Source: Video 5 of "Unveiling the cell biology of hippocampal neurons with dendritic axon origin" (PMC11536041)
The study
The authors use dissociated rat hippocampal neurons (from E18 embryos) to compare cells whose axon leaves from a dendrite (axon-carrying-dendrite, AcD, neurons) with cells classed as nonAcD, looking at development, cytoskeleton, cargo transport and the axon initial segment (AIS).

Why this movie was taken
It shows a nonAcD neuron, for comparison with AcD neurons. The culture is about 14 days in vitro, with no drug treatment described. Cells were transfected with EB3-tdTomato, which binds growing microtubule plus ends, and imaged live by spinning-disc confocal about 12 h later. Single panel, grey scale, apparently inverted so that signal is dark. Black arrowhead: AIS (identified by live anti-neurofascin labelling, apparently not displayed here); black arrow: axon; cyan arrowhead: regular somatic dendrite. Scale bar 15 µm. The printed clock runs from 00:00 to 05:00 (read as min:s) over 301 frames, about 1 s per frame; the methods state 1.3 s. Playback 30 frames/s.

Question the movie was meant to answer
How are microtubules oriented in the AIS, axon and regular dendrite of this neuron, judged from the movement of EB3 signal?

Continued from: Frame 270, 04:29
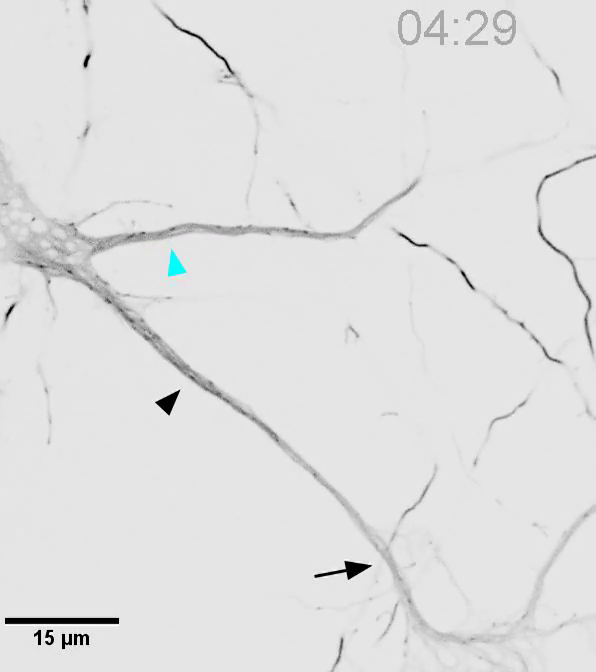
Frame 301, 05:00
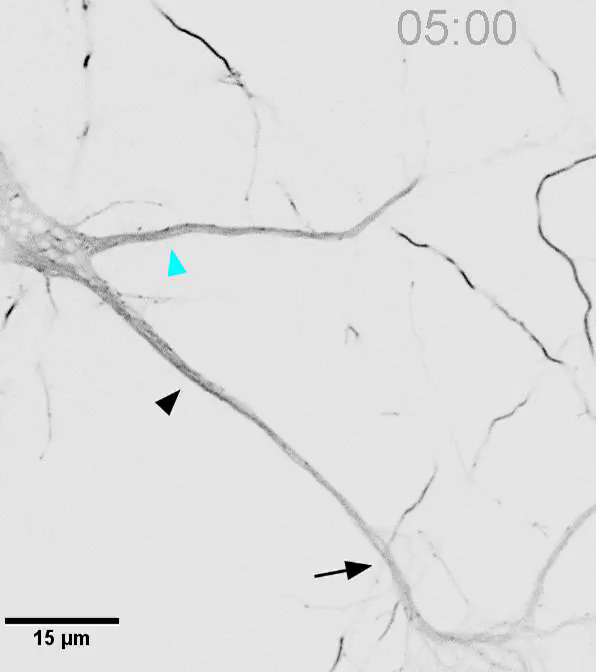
Microtubules in the regular dendrite are still growing outward as the recording ends. A strong EB3 comet advances about 3 µm in 31 s, near 0.1 µm/s, to reach the marked stretch, one of this dendrite's clearest plus-end-out examples.

In the process above the dendrite root, the terminal spot disappears within about 10 s. The follower grows outward by almost 2 µm behind it, so the apparent retreat is replacement, not an inward-growing plus end. In the thin side process, comets still advance by 1.5 to 2 µm, within a visible length about 9 µm shorter than at the start. The neighbouring fine process has kept its length, so this loss is local, through retraction or loss of focus.

At the AIS, comets advance outward by 2 to 3 µm over the streaks. The inward spot in the distal axon shaft creeps another 2 µm toward the soma.

Overall, plus-end-out growth is well supported in the fine processes, the axon root and the AIS. In the axon beyond, it prevails apart from three inward spots in one stretch. In the dendrite, outward comets greatly outnumber inward ones, but four inward comets show that orientation is mixed.

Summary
This neuron continually renews its microtubule tracks by adding tubulin at plus ends, which EB3 marks as moving comets. Throughout the movie, comets stream away from the soma in the axon root, AIS, axon, dendrite and fine processes, near 0.06–0.1 µm/s by the printed clock and slightly slower in the AIS than in the dendrite. A few grow the other way. In the dendrite, inward comets appear at 00:11–01:17, 01:43–02:04, 02:50–03:22 and 03:52–04:16. In the thin process beside the AIS, leading comets fade near the tip around 00:36, 01:33 and 02:28, and followers reuse the same route. Later runs end progressively nearer the base, as the visible process shortens from about 23 to 14 µm while its neighbour above the dendrite root keeps its length. The AIS keeps a streaky EB3 pool throughout, probably bundled lattice beneath dynamic ends. Comets also enter short protrusions on the dendrite (00:39–00:57, 01:40–02:14, 03:28–04:10). EB3 signal dims steadily, mainly as bleaching would cause, but comets remain plentiful at 05:00.

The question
The movie answers the question well for growing microtubules. In the axon root and AIS, well over a hundred comet runs go outward and no inward one holds up on inspection, so growth there is essentially plus-end-out. In the axon beyond, outward runs prevail, but three short inward ones (00:00–00:25, 02:17–02:31, 04:04–05:00) occur in one stretch well past the AIS. These may be rare reversed microtubules or another neurite lying along the axon. In the regular dendrite, about 85 outward runs face four inward comets, one reaching the marked stretch, so orientation is mixed with a strong outward bias. EB3 reports only growing ends. In mature dendrites, other work finds that stable microtubules are mostly minus-end-out and dynamic ones mostly plus-end-out (PMC12718633), so this movie probably understates the minus-end-out share. One cell cannot show how typical this is.

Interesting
First, the side process beside the AIS loses about 9 µm of visible length while plus ends keep arriving, each run ending closer to the base. I am fairly sure of the shortening, but not whether it is retraction or defocus, nor whether microtubule loss would cause or follow it. A membrane label in three dimensions, with and without mild actin or microtubule disruption, would separate these.

Second, comets leave the dendrite shaft, run 1.5–3 µm along thin protrusions and stop near the tip (00:39–00:57, 02:02–02:14). EB3-tipped microtubules are known to enter dendritic spines transiently (PMC8875759). Entry is fairly clear here; what admits them is not. Adding actin and postsynaptic markers, with changes in synaptic activity, would show which protrusions admit microtubules.

Third, EB3 streaks persist in the AIS while comets pass over them (00:00 to 05:00). Ankyrin-G binds EB proteins and, in non-neuronal cells, anchors microtubules to the membrane through them (PMC6839619), so it may hold this pool, but overexpression or dense overlapping comets could look similar. Photobleaching recovery, ankyrin-G depletion and endogenously tagged EB3 would test this. I am fairly sure of the persistence, unsure of its basis.

